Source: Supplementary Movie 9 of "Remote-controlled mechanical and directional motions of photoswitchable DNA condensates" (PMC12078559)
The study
The authors build micrometre-sized, membrane-free condensates from synthetic Y-shaped DNA motifs. Azobenzene in the sticky ends makes binding between motifs light-sensitive: UV weakens it, visible light restores it. There are no cells.

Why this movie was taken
It tests cargo handling by a liquid condensate lit over only part of its area. A photoresponsive liquid DNA (Y2x4, 6-nt sticky ends) is cross-linked to a non-photoresponsive DNA (Y0), whose gel-state particles serve as cargo in the liquid condensate. A digital mirror device confines light to a region about half the size of the target, moved stepwise by hand, with UV (360–370 nm) and visible light (460–495 nm) alternated at low frequency. Nearby unirradiated liquid condensates serve as position references; the field of view may be shifted during recording. Single grey-scale panel, apparently phase contrast; about 41.5 °C according to the matching figure. The illuminated region and cargo are not labelled in the frames shown. Printed clock 0.0 to 118.8 s; scale bar 20 µm.

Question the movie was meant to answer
What happens to a cargo-loaded liquid DNA condensate, and to its cargo, under localized, slowly alternating UV and visible light?

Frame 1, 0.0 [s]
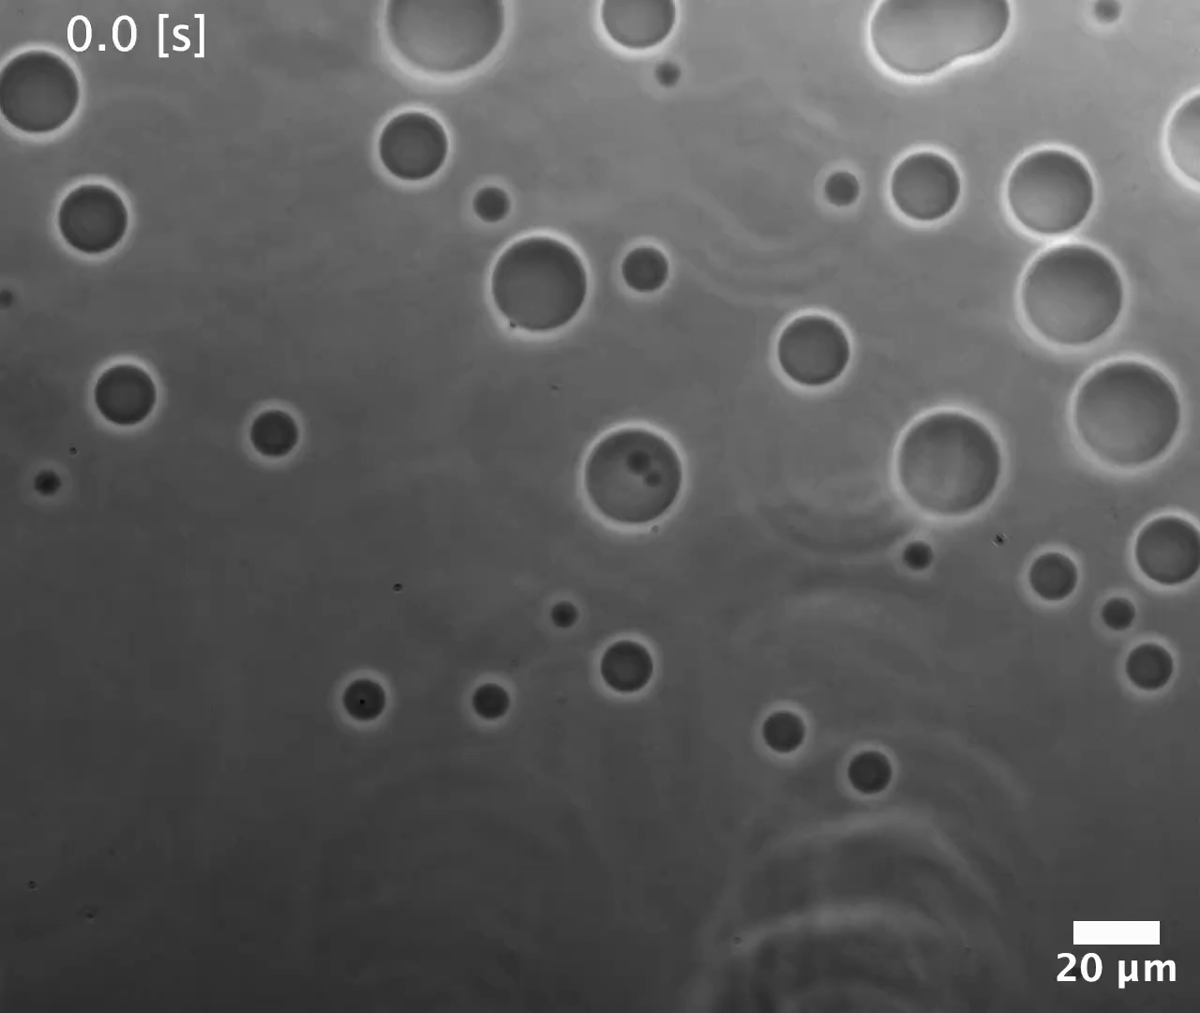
The Y-shaped DNA motifs have phase-separated into DNA-rich liquid droplets in a dilute solution, held together by sticky ends that continually pair and let go. Surface tension rounds nearly every condensate, and the notched outline of one large body at the upper edge suggests two droplets caught partway through fusion, as expected of a liquid.

One condensate near the middle of the field, about 22 µm across, encloses two or three denser bodies a few micrometres wide. These are probably the cargo: gel-state Y0 particles, whose longer-lived bonds should keep them solid, retained by the cross-linking between the two DNAs. The other droplets lack comparable inclusions, so this one is the likely target and its neighbours can serve as position references.

The azobenzenes make this liquid's cohesion adjustable. UV, by driving trans-to-cis isomerization, should weaken sticky-end pairing, and visible light should restore it. Lighting only about half the droplet would make bonding, and hence surface tension, uneven across it. The experiment asks whether slow alternation then deforms, stirs or moves the droplet, and whether the non-responsive cargo stays inside.

For now the loaded droplet is round with a smooth edge and its cargo lies off-centre, with no sign yet of a light response. A single frame cannot show whether anything is moving.

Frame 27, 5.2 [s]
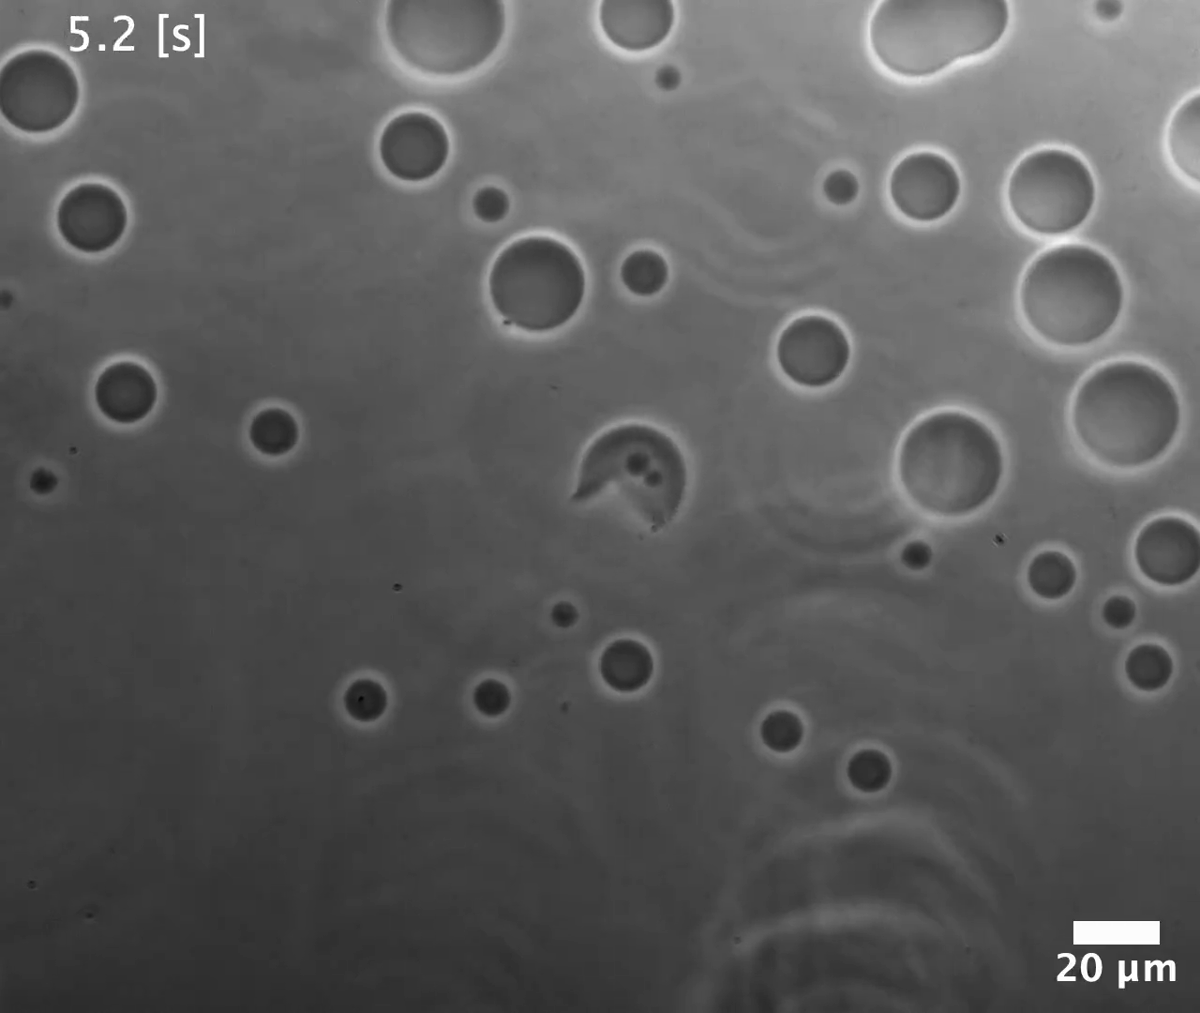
The loaded condensate is losing DNA from the side away from its cargo, probably because UV on that part has switched azobenzenes to cis and sticky ends now come apart faster than they re-pair. The round droplet still looks intact at 0.8 s, pales at one spot by 1.2 s and has a wedge-shaped gap by 1.6–2.0 s, which then widens into a crescent. The whole field is about one per cent brighter from 0.4 to 2.4 s, probably stray light from a UV pulse. Unaltered neighbours argue against general warming and place the lit zone here, confirming this droplet as the target.

Most of the missing liquid has probably dispersed as motifs or small clusters, since the crescent bulges outward by only about 1 µm. One arm has been drawn into a point just beyond the original outline, so some liquid is also flowing. The gap goes on opening for two to three seconds after the brightening ends, as expected if cis-azobenzene persists without light. A uniform liquid would round off such corners; their persistence suggests cohesion that is still uneven, high viscosity or contact with the glass.

The two cargo bodies stay compact and nearly stationary inside the remaining liquid, near the gap, consistent with Y0 lacking azobenzene. No net transport is evident yet.

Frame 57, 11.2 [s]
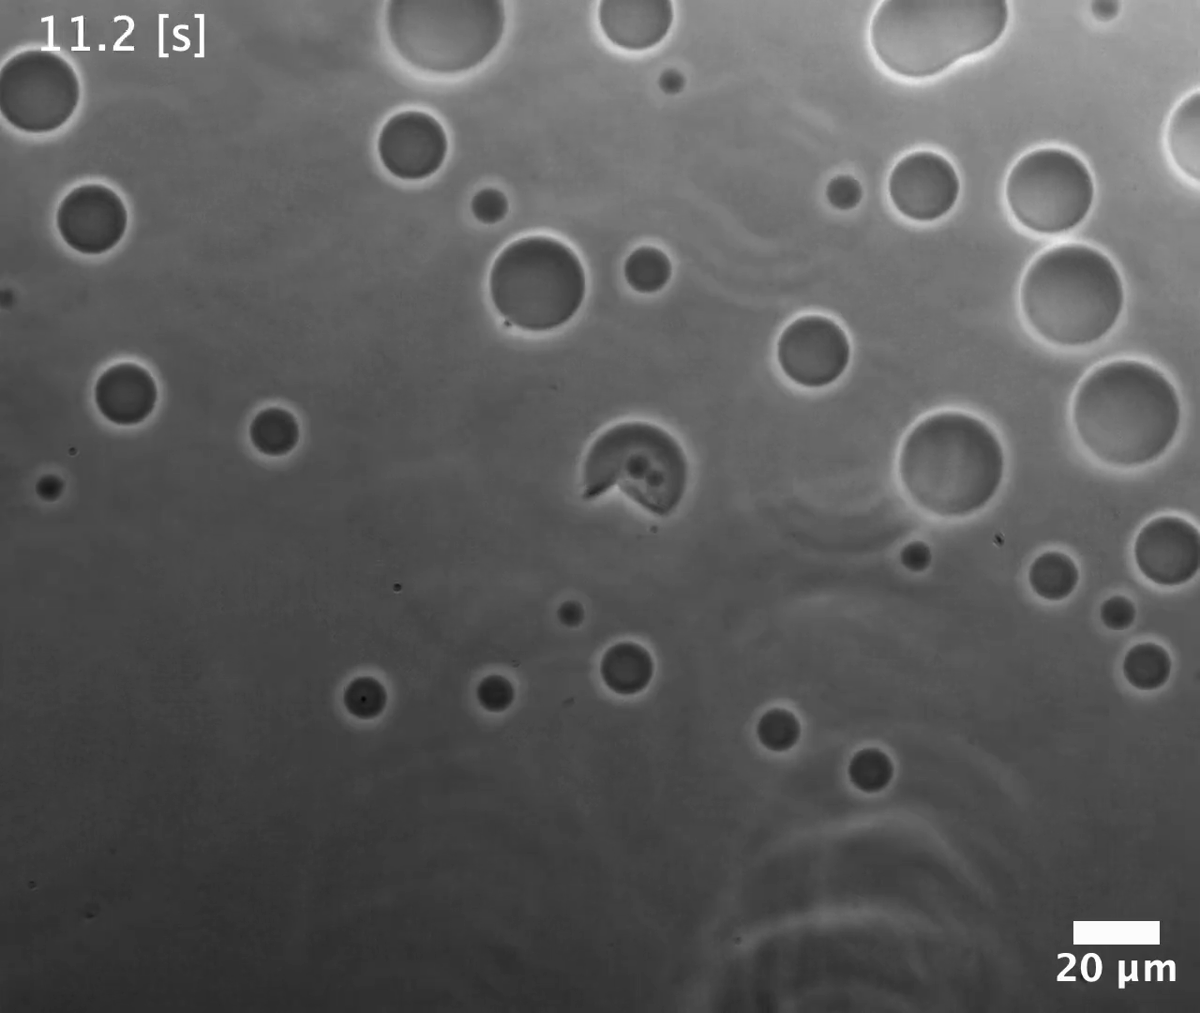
The remaining liquid is slowly pulling itself together: the gap was carved in a couple of seconds, whereas the crescent's arms have retracted only 2–3 µm in about six. The arm on the cargo side has shortened and thickened into a blunt lobe, while the opposite arm is shorter but still pointed. Thickening at the gap's inner edge favours inward flow driven by surface tension over further dissolution alone.

UV has probably been cut off. A shadow crosses the field at 5.6 s and leaves it brighter, as if a filter set had been swapped, and crosses again at 10.8 s to restore the earlier level. No bright patch appears on the condensate in between, so it is unclear whether visible light helped sticky ends re-pair or the liquid simply relaxed once UV ended.

The lost half has not re-formed, consistent with its motifs having dispersed. The cargo stays enclosed and nearly still against the large, unchanged neighbours, so there is no clear transport yet. The notched body at the upper edge has also barely rounded in 11 s, so viscosity or surface adhesion may help preserve the crescent's corners.

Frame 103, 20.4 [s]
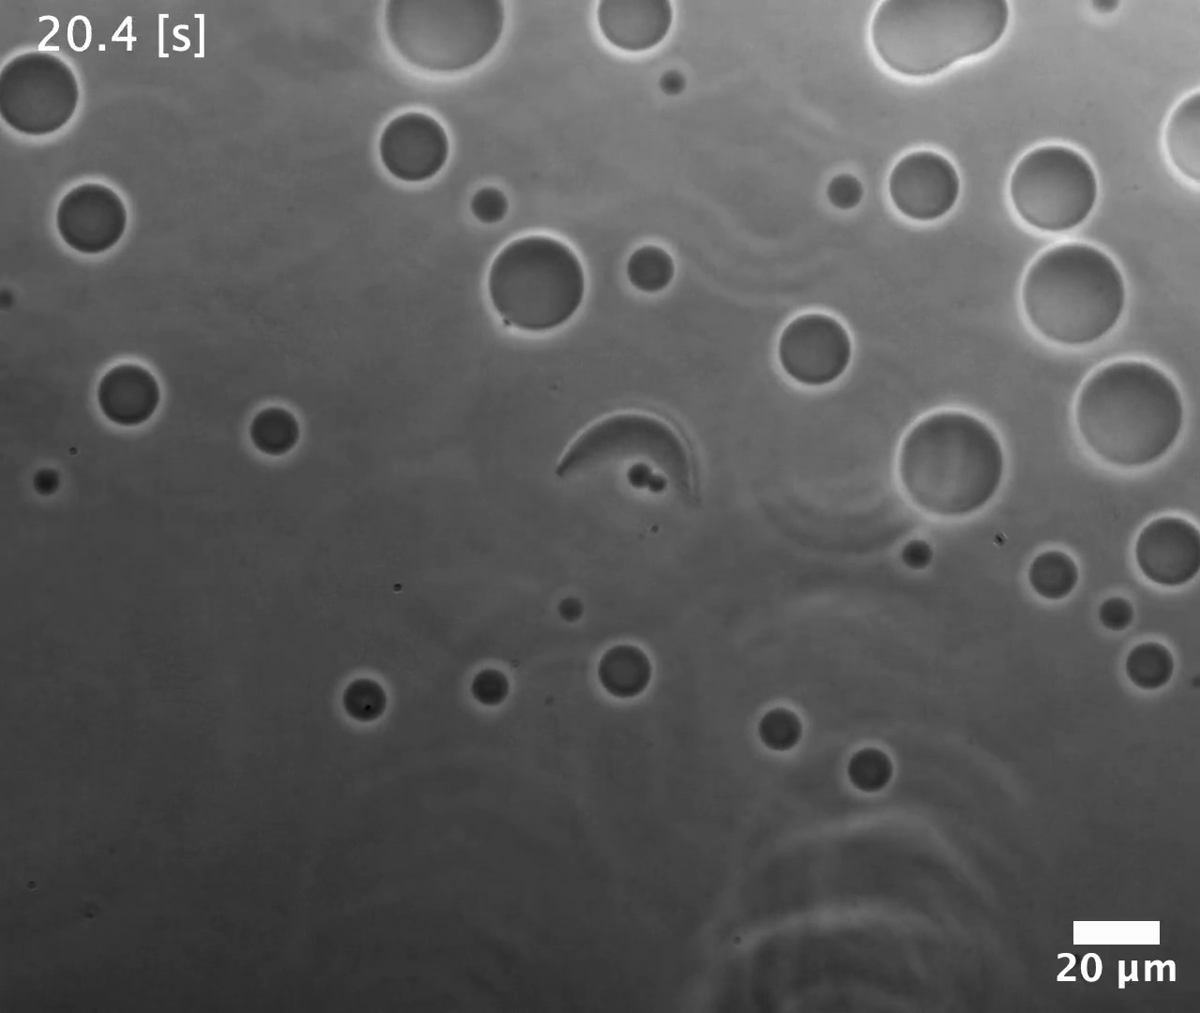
A second round of light-driven loosening is now eating into the liquid around the cargo, probably because the UV region was stepped further into the droplet. The crescent barely changes until about 14.4 s. The field then brightens slightly twice, at about 14.4–16.4 and 18.0–20 s, as in the first round, and the DNA responds in two steps. The lobe below the cargo fades from about 15 to 17 s; from 18 s what remains stretches into a thin arc. The retraction I described earlier has stopped and reversed.

The remaining DNA is not just being trimmed. The arc widens from about 24 to 32 µm, its tips reach past the old outline, and its outer edge advances about 2 µm away from the gap, with a faint band along the rim. Liquid is therefore flowing outward, probably because weakened pairing lowers surface tension and viscosity, though spreading on the glass could contribute.

The two Y0 particles stay compact and touching, as expected without azobenzene. They now sit at or just outside the arc's inner edge, shifted about 2 µm toward the gap, so the liquid is leaving its cargo behind rather than carrying it. Whether a thin liquid layer still holds them is unclear.

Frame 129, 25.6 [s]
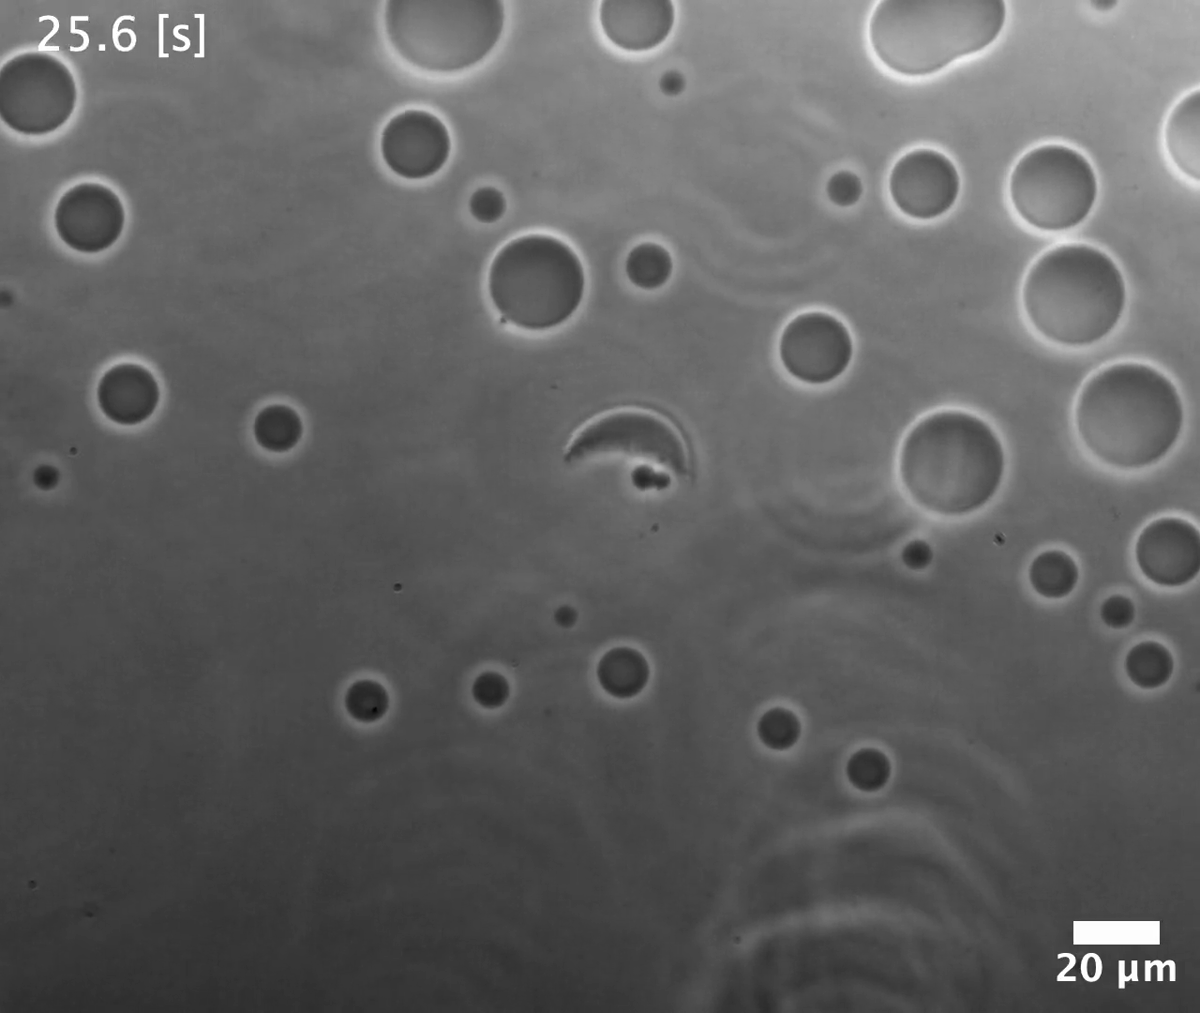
The remaining liquid has stopped spreading and begun to pull back together, probably because UV has been cut off rather than because visible light has arrived. The field steps to its brighter level at about 21 s, as it did in the earlier pause, but no bright patch appears on the condensate. For the first two seconds or so the arc changes little. From about 23 s its tips draw inward and its hazy inner margin sharpens, so the span falls from roughly 33 to 29 µm, and the faint arm beside the cargo shortens most. Retraction without obvious further fading suggests flow driven by surface tension more than dissolution, but some thin liquid at the tips could also have dissolved. Unmodified cis-azobenzene has a half-life of 1.4 days in benzene at 35 °C [PMC9951306], so return to trans in the dark is an unlikely cause within seconds.

The outer edge does not fall back with the tips; it holds its advanced position or gains slightly, so the liquid is gathering on the side away from the gap.

The two Y0 particles remain paired and turn slightly. They drift about 2 µm farther from the liquid by 24 s, then begin to come back by less than 1 µm as the tips retract. Adhesion probably persists, but the liquid has not yet re-engulfed or clearly towed them.

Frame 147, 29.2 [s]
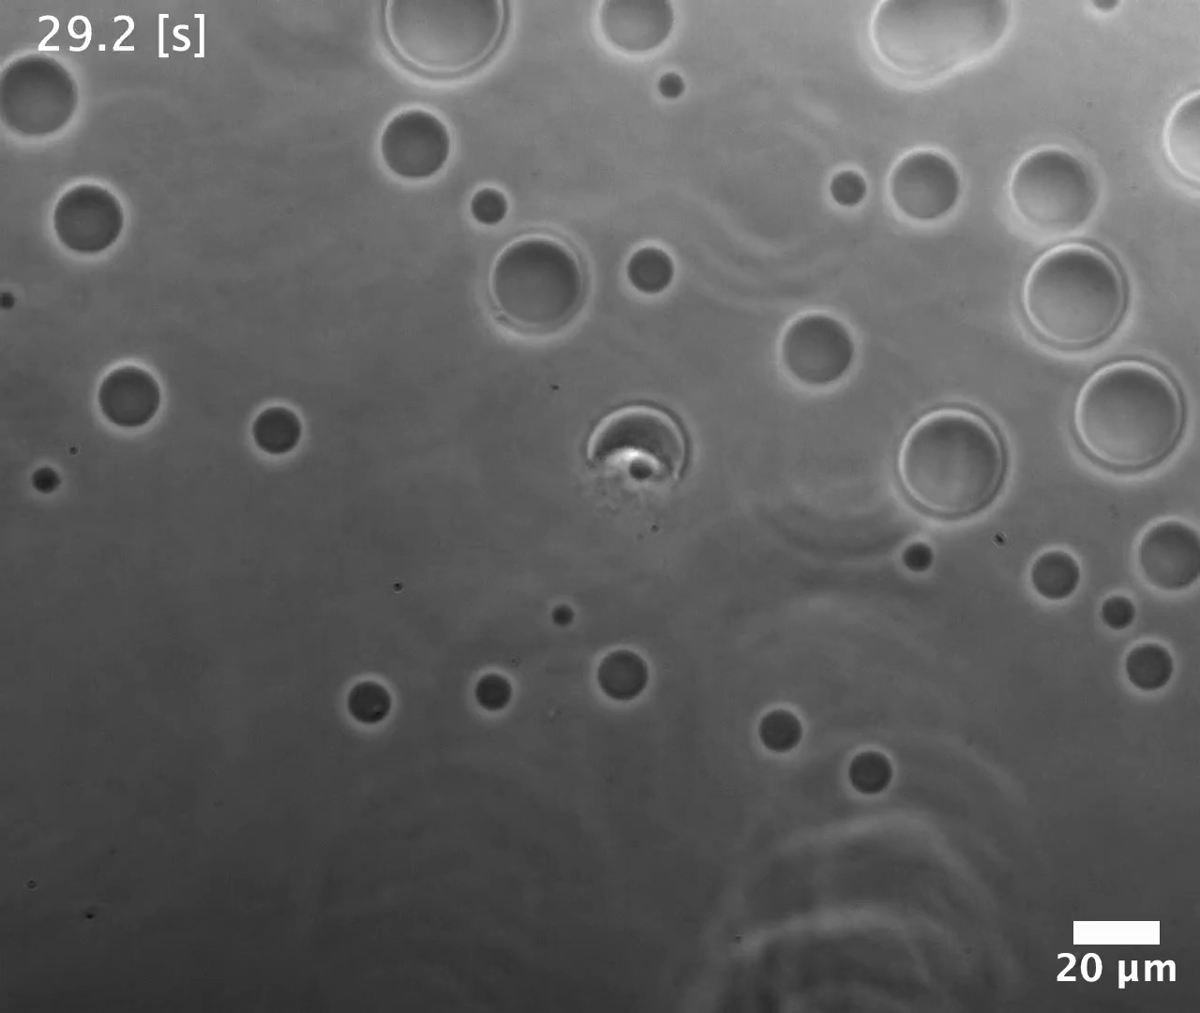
The loaded condensate is recovering cohesion and drawing in around its cargo. A bright, straight-edged patch covers the gap and the particles from 26.0 to 27.6 s and reaches the arc's inner margin; it is probably visible light seen directly in its projected shape. The arc's span drops from about 29 to 24 µm, mostly by 26.8 s, and the arc thickens into a cap, as expected if restored sticky-end pairing raises surface tension. This recoil is much quicker than the slow retraction that preceded the light.

Fine grains are visible beyond the cargo by 28.0 s, as soon as the patch goes dark and two seconds after it appeared. They are probably DNA motifs dispersed by UV that are condensing again as their azobenzenes return to trans, although residual debris is possible.

The Y0 pair follows the recoil. By 28.0 s it has moved about 2.5 µm toward the cap and 1–2 µm sideways, more than most nearby small droplets drift, so adhesion to the retracting liquid probably tows it for the first time. This mostly undoes the drift away from the liquid seen under UV. A focus shift at 29.2 s alters every outline, so re-engulfment or separation of the pair cannot yet be judged.

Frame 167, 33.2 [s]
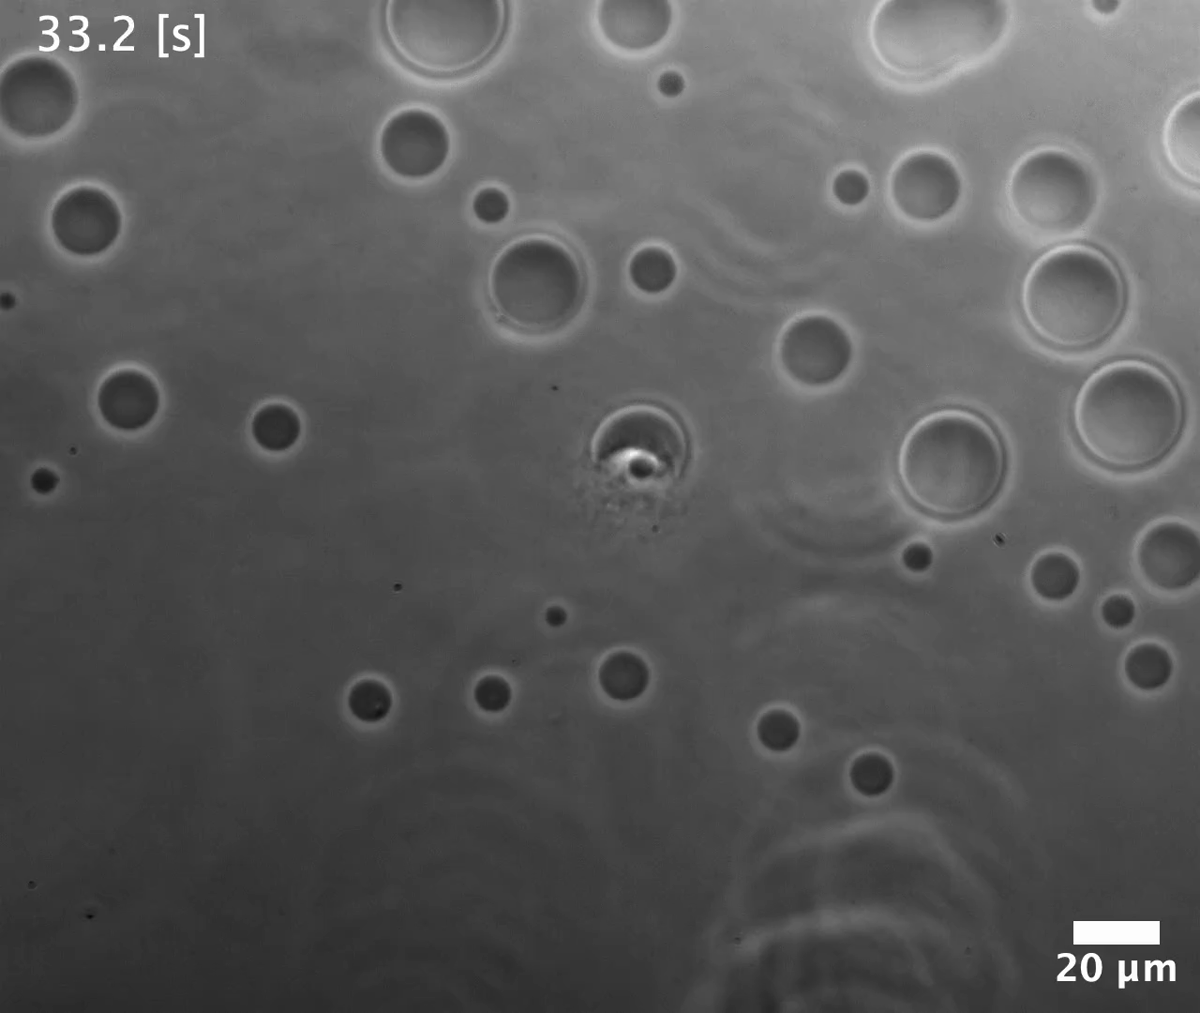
The cap is relaxing only slowly now, while DNA lost earlier is probably condensing again on the cargo side. The cap's span shrinks by only about 1 µm, to roughly 22 µm, as its tips draw in slightly. Surface tension therefore still seems to be acting, but much of the fast recoil is over and no new UV-like erosion appears.

The grains beyond the cargo become more distinct and numerous, filling a patch that reaches about 12 µm past the cap, where liquid had been lost. Focus looks steady after 29.2 s, so this favours new small condensates over leftover debris: as azobenzenes return to trans, motifs that have not diffused away could re-pair locally. The grains have not visibly fused with the cap.

The cargo stays at the cap's concave edge, moving no more than small neighbouring droplets jitter. It is neither towed nor clearly re-engulfed, and only one dark body is distinct, so whether the pair persists remains unclear.

